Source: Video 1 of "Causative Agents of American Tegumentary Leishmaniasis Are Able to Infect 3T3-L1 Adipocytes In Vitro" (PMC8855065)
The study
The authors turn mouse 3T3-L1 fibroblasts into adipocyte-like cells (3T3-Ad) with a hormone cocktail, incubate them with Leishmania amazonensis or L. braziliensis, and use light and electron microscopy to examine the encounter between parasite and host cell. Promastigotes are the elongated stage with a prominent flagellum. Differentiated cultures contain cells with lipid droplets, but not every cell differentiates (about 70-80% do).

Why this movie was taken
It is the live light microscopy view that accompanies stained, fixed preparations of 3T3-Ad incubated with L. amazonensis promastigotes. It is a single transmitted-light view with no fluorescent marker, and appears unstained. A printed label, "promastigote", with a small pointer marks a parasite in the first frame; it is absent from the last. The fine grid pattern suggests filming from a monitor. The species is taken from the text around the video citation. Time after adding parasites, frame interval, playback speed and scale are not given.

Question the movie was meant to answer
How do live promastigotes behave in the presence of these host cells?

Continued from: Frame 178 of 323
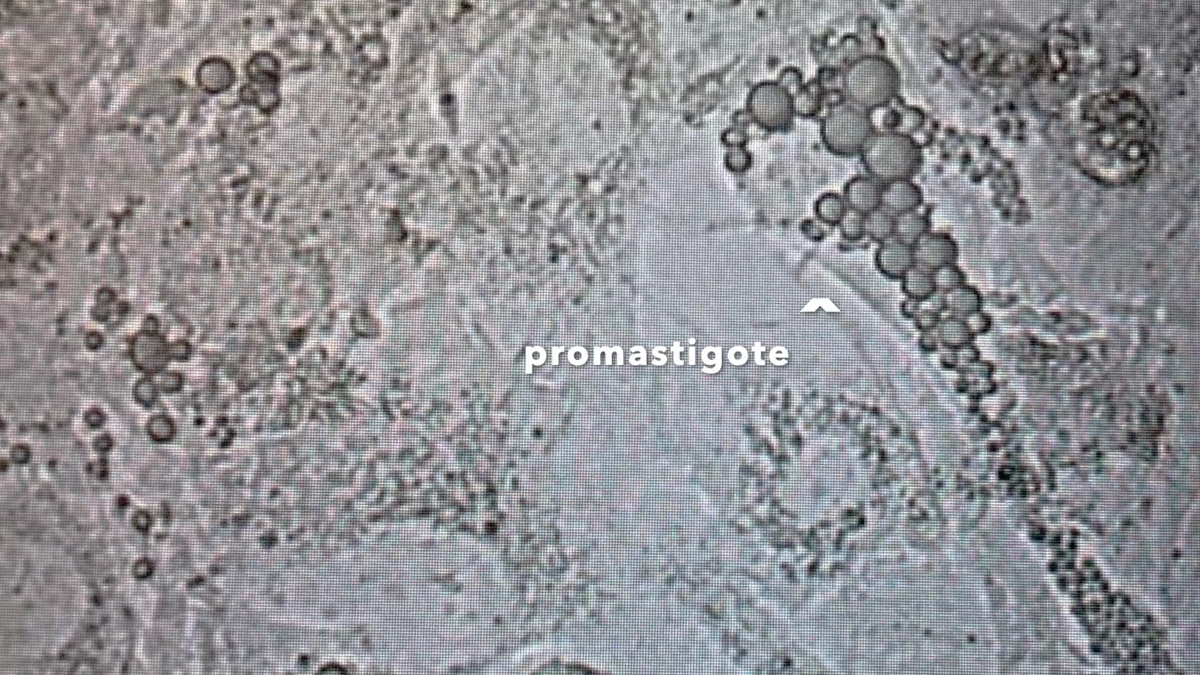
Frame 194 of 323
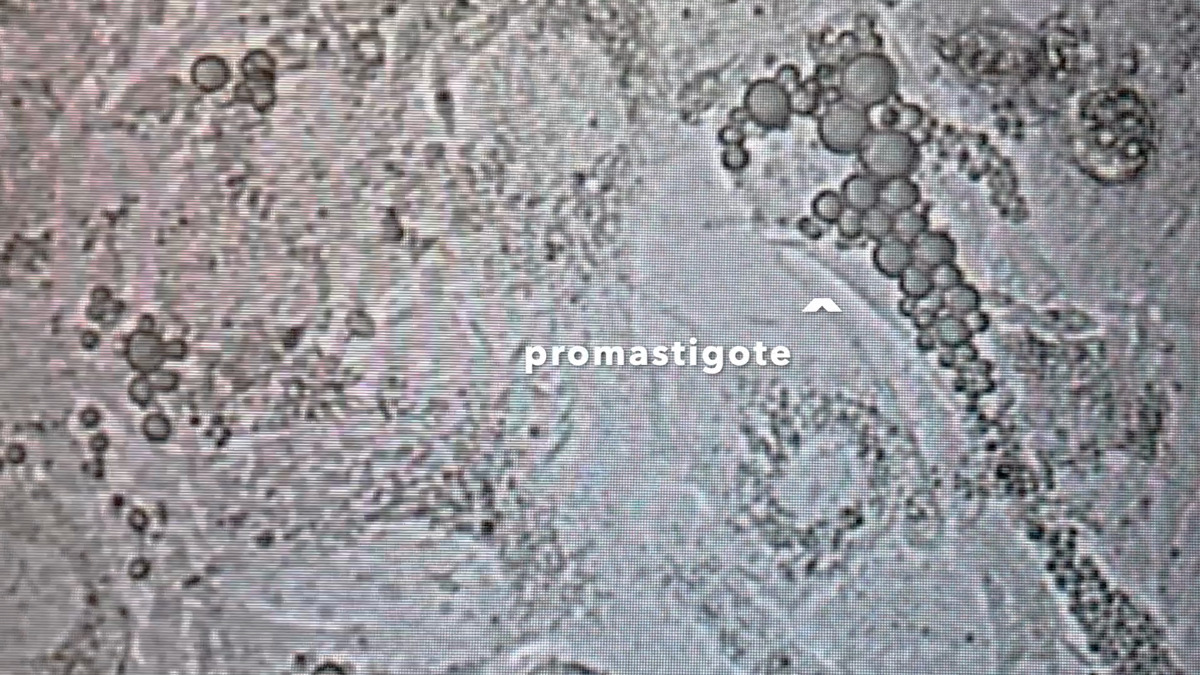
The labelled promastigote carries on the pivot until its body again lies along the upper stretch of the host margin. It turns through about 50 degrees in the first few frames and then stays there as a dark streak pointing away from the adipocyte's small droplets, with its near end close to the earlier hinge. The body remains in view, so it has neither detached nor been taken up. A second swing to the same resting place fits a live parasite hinged at one end and moved in bouts, probably by its flagellum; something about the host edge, or the tether itself, may limit how far it turns.

Across the clear space, the slender form at the edge of the granular cytoplasm thickens and bends into a longer oblique body while the dark granule beside it stays still. It may be another promastigote, or two thin bodies overlapping.

The tuft beside the smaller droplet cluster shows modest changes in its spokes around the same centre, with none clearly leaving. The lipid droplets keep their sizes and neighbours, so the host shows no visible response.

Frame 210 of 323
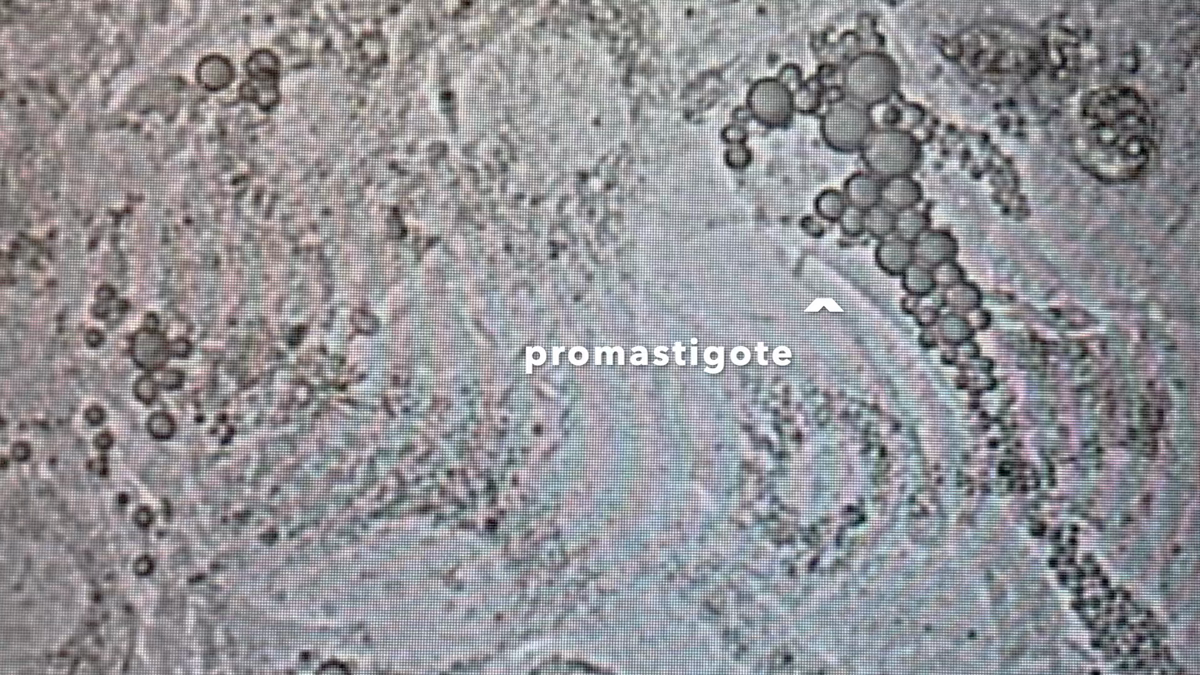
The labelled promastigote swings back out from the host margin a second time. It lies along the upper stretch for most of the interval, then turns quickly in the last few frames and ends as a short, oblique form whose near end is again beside the adipocyte's small droplets. The short outline suggests it is still tipped through the depth of the field. This second return over the same arc strongly favours a parasite hinged at one end and rocked in bouts, probably by its flagellum, over a new arrival or one that had been engulfed.

Beside the smaller droplet cluster, the tuft's spokes splay into a clearer star and then become less distinct around the same centre, while nearby droplets stay sharp. That suggests local movement, as gathered promastigotes might produce. At the edge of the granular cytoplasm, the slender form breaks up and then reappears as a shorter oblique body below the dark granule.

The lipid droplets keep their sizes and neighbours throughout.

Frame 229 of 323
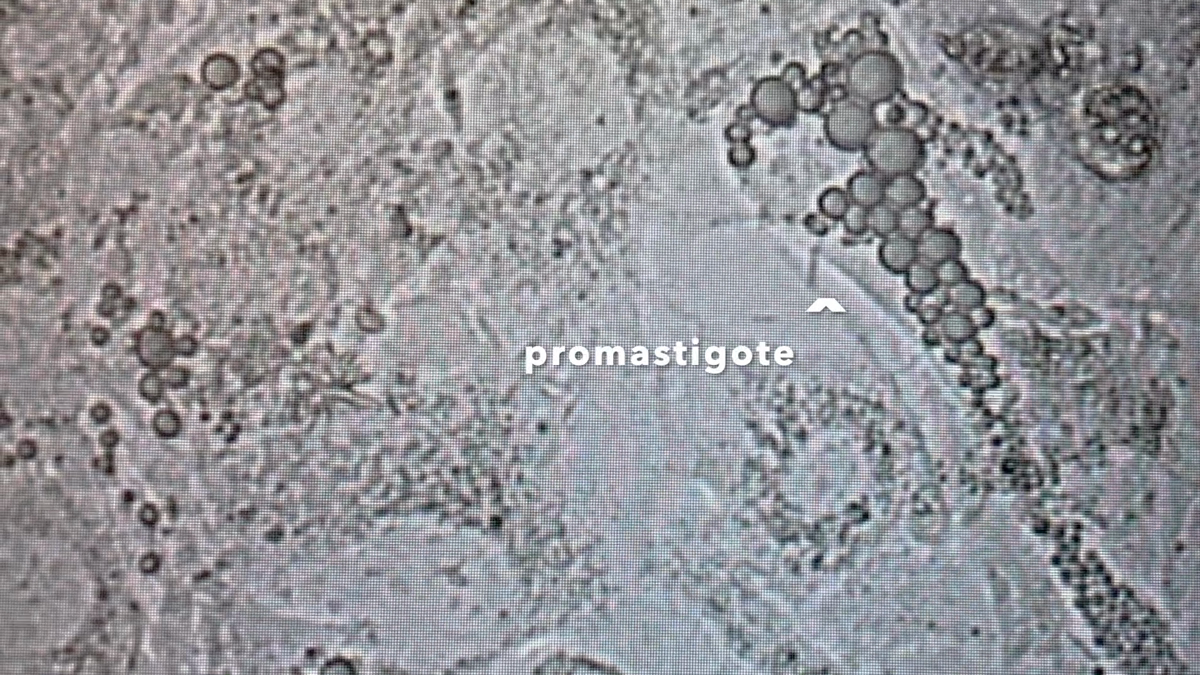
The labelled promastigote pivots both ways. Its free end first leans a little farther toward the upper stretch of the host margin, then swings back by about 40 degrees until the body stands steeply, with its near end still beside the adipocyte's small droplets. A reversal of tilt without travel fits a live cell held near one end and rocked back and forth, probably by its flagellum. The flagellum and any contact point remain unresolved, and a loose or sliding hold is possible.

Across the clear space, the slender form at the edge of the granular cytoplasm also moves: it stands upright below the dark granule midway, then is harder to make out. The granule itself stays still, which argues for real movement.

Beside the smaller droplet cluster, the tuft's spokes change layout strongly and end as a fan, with long spokes bending to one side, while the adjacent droplets are unchanged. This strengthens the case that its members move actively, though not that they are parasites. The host droplets keep their sizes and neighbours, and no uptake is visible.

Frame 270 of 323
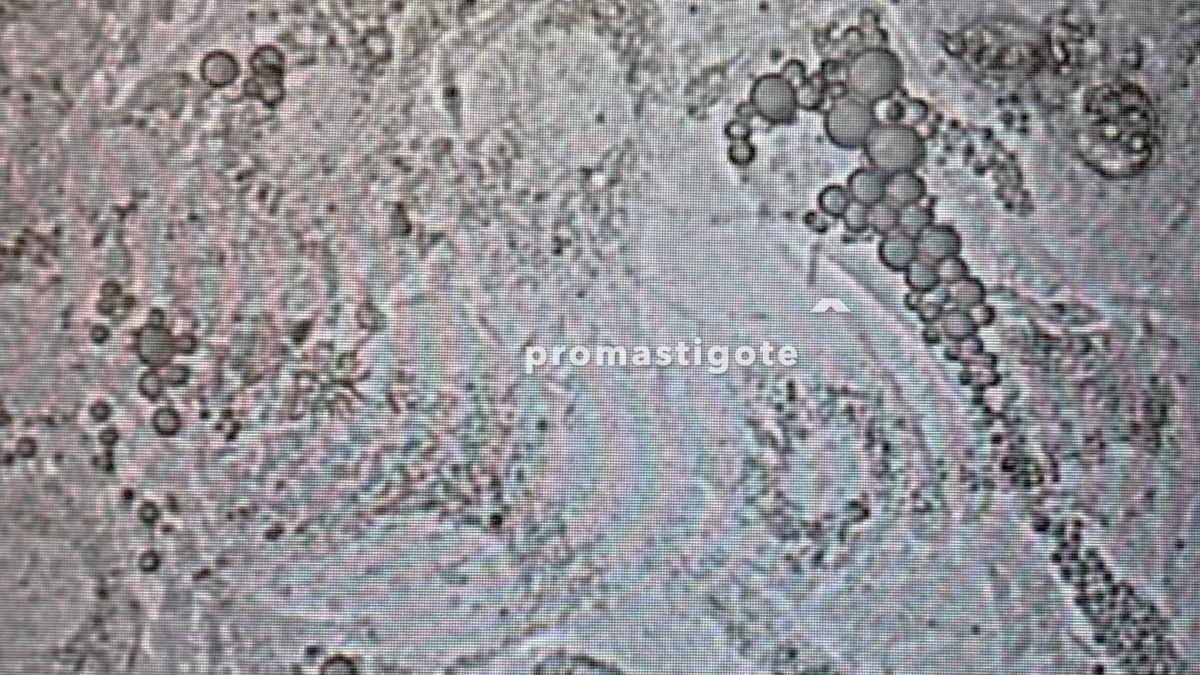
The labelled promastigote rocks repeatedly without leaving. Its free end leans gradually toward the upper stretch of the host margin by about 20 degrees, returns quickly to a steep pose, leans out again and returns once more, while the end beside the adipocyte's small droplets stays put. These swings are smaller than those that carried it onto the margin, and the body is visible throughout. A slow lean with a quicker return fits a held cell pushed by irregular flagellar beating or pulled back by its tether, but neither can be seen.

The tuft beside the smaller droplet cluster is active too. Its spokes begin as a fan pointing mostly away from the droplets, become denser, then splay more evenly, with several reaching to the opposite side. Neighbouring droplets and a dark granule keep their shapes, so focus change alone is a poor explanation. This modestly strengthens the case for live promastigotes wriggling in a rosette-like group, but no flagella or individual cell bodies can be followed.

The slender form at the edge of the granular cytoplasm alternates between upright and oblique poses and is then lost from view. The host droplets keep their sizes and neighbours, and no uptake is visible.

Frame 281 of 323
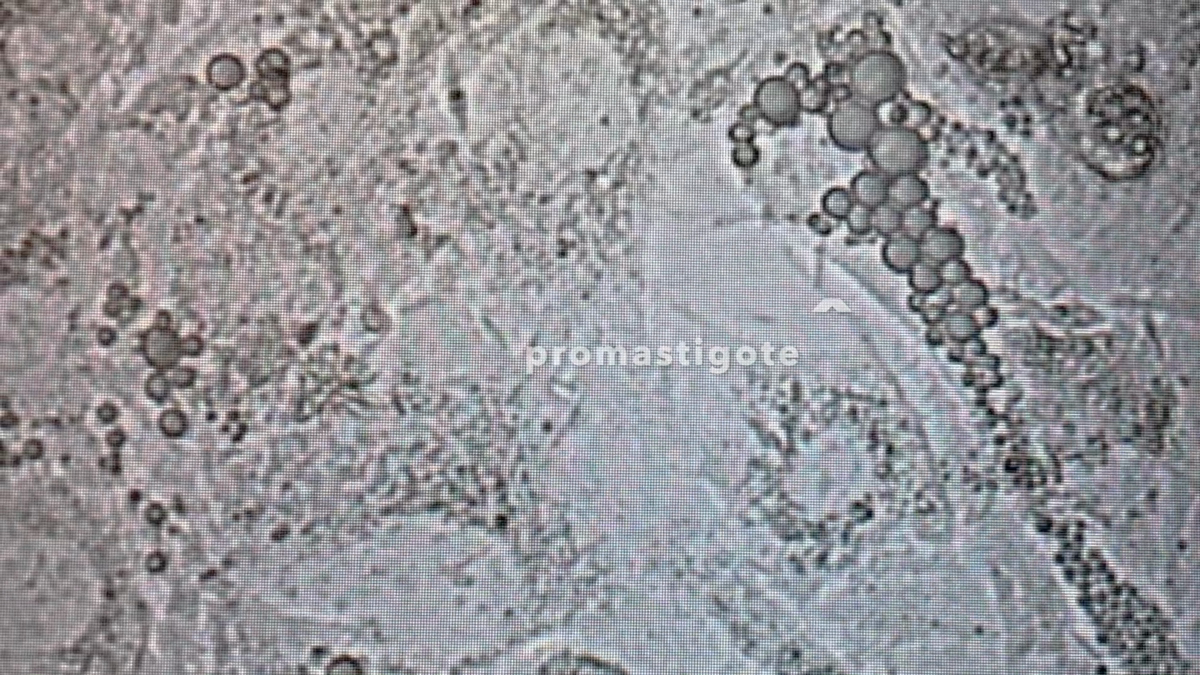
At the edge of the granular cytoplasm beyond the clear space, a slender form reaches straight out past the dark granule into the clear area for a few frames, then swings or withdraws, and an oblique body is seen by the granule again. The granule stays still throughout, so this is movement of the form itself. A motile promastigote anchored at that edge would behave this way, although a flexible host structure remains possible.

The labelled promastigote tilts slightly to its steepest pose and stays there, with its near end beside the adipocyte's small droplets. A brief lean to the other side is no more than a few degrees. This quieter spell fits a held cell between bouts of rocking but would also fit an unattached one at rest.

The tuft beside the smaller droplet cluster keeps its star-like form while its spokes shift around a centre that does not move, again more than the adjacent droplets and granules change. No member is seen leaving. The host droplets keep their sizes and neighbours, and neither uptake nor a lipid response is visible.

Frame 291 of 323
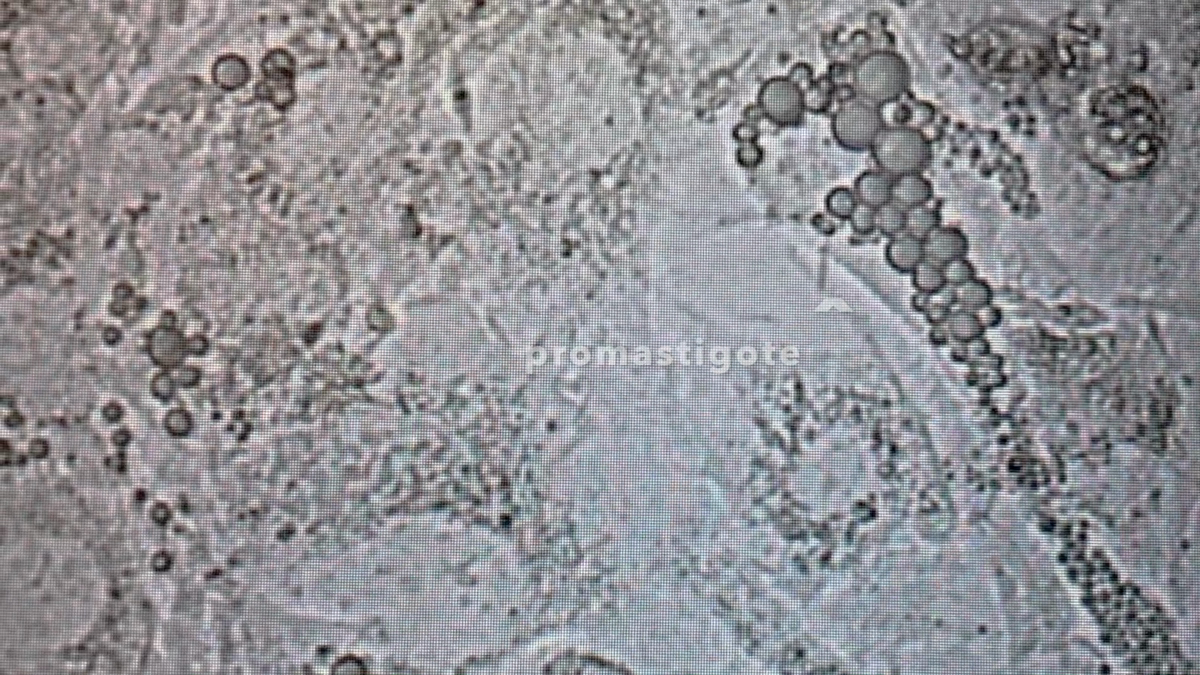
The labelled promastigote continues its quiet phase, standing steeply beside the adipocyte's small droplets with no measurable swing or travel beyond the shared drift of the field. The longer pause still fits a held parasite between bouts of rocking, without proving adhesion.

The slender form at the edge of the granular cytoplasm is the more active one. It begins as a short body below the dark granule and becomes a longer, more oblique one reaching toward the clear space, while the granule stays put. If it is a promastigote, its flexing shows that parasites in this field move at different times rather than together, as a shared fluid current would make them do.

The promastigote group, if that is what the tuft is, keeps its place beside the smaller droplet cluster, but its star of slender spokes loses definition while adjacent droplets stay sharp. Bodies tilting out of the focal plane could do this, and screen blur may add to it. No spoke is seen leaving. The host droplets keep their sizes and neighbours, and no uptake is visible.

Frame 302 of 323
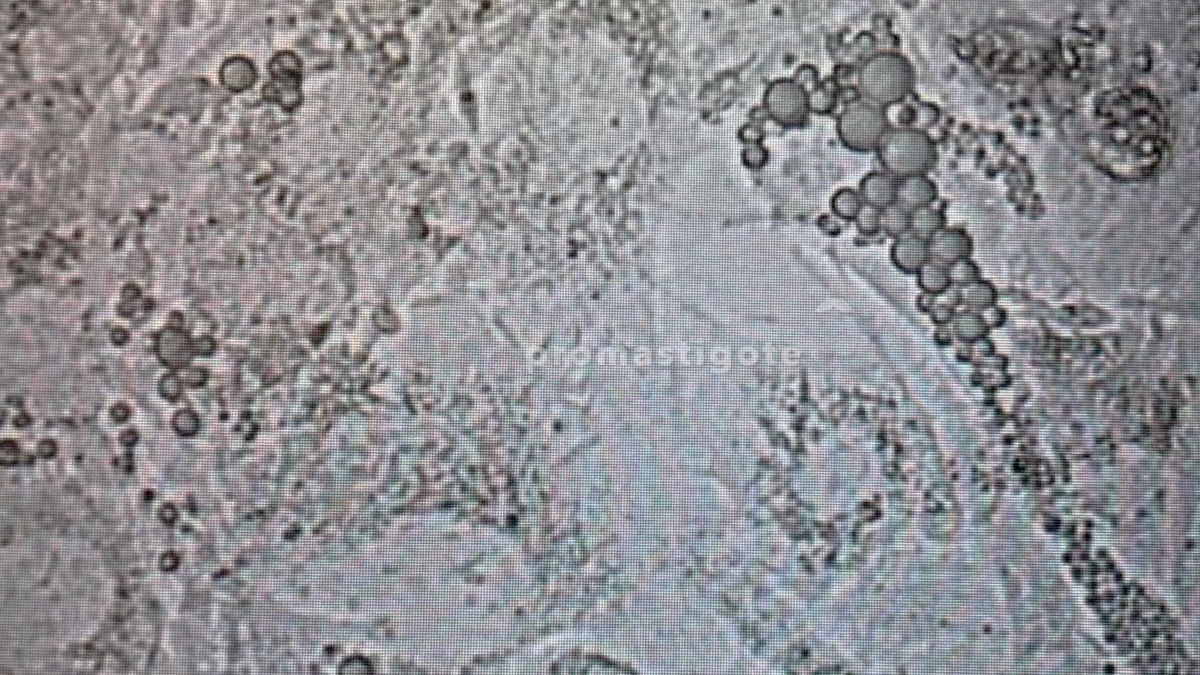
The labelled promastigote ends its long pause by swinging the other way. Its free end passes the steepest pose and turns by about 40 degrees toward the lower stretch of the host margin, the side running along the droplet chain, until the body lies close beside the pale line. It grows fainter as it meets that line but stays traceable, and the end beside the adipocyte's small droplets does not move. Its earlier large swings all went toward the upper stretch, so the cell can turn to both sides of one fixed point. That is what a hinge would allow, and a steady current would not readily push it both ways. Flagellar beating is the probable drive, though it is not seen.

Because the body remains visible, its weaker contrast is not evidence of uptake. No host membrane is seen rising, but fibroblasts can admit promastigotes without ruffling (PMC13061318), so that absence alone decides little.

The tuft beside the smaller droplet cluster rearranges around the same centre and regains a clearer star, so its recent loss of definition was not dispersal. The host droplets keep their sizes and neighbours, showing no lipid response.

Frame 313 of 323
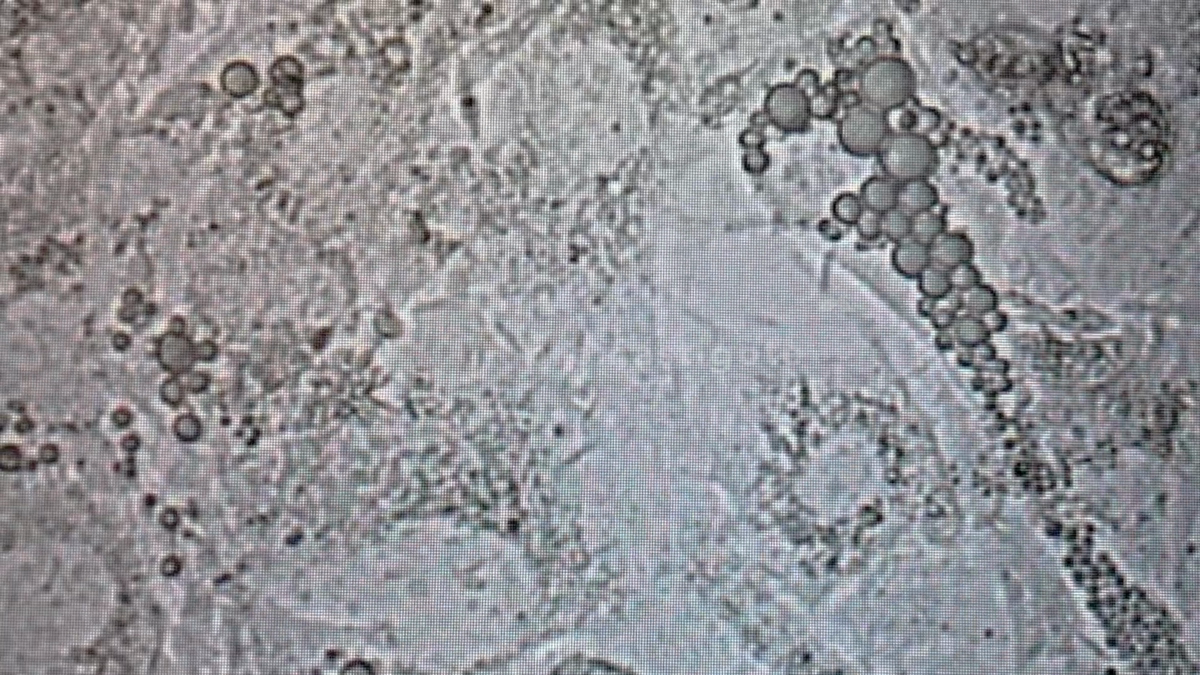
The labelled promastigote swings back from the lower stretch of the host margin. Its body turns by about 45 degrees within the first half of the interval, passes the steepest pose, and settles leaning slightly to the other side, with its near end beside the adipocyte's small droplets throughout. The whole return can be followed, and the body sharpens as it leaves the pale line, so its earlier faintness came from lying against the margin. Having turned to both sides of one point and come back each time, it fits a live cell held near one end and rocked in bouts, probably by its flagellum. The tether itself is inferred.

The slender form at the edge of the granular cytoplasm shortens and then lengthens again, curving out toward the clear space, while its dark granule stays still.

The tuft beside the smaller droplet cluster keeps its star form around the same centre, and a compact dark profile becomes distinct low within it, perhaps a slender body turned end-on. The host droplets keep their sizes and neighbours, so no lipid response is visible.

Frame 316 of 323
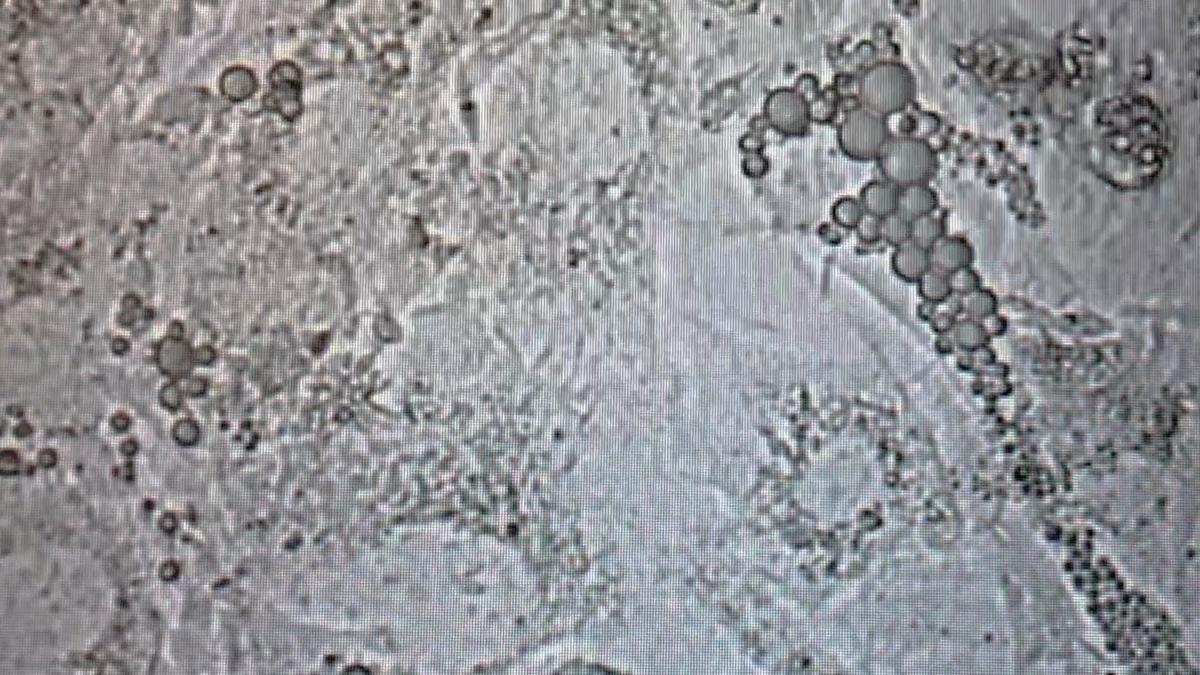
The slender form at the open edge of the granular cytoplasm, between the tuft and the loaded adipocyte, changes pose again. It first lies long and oblique beside the small dark granule, then steepens and looks about half as long by the end, while its lower end and the granule keep nearly the same relation. Flagellar beating could tilt such a body partly out of focus, which would shorten its outline. Like the labelled parasite, it moves about one end without travelling, so it may be another live promastigote rocking in place. A flexible host process or mitochondrion remains possible.

The labelled promastigote holds its steep posture beside the adipocyte's small droplets, moving only with the slight drift of the field. This fits a pause after its return from the margin, without adding evidence of adhesion. The tuft keeps its star form with no rearrangement beyond flicker. The host droplets keep their sizes and neighbours, and no uptake is visible.

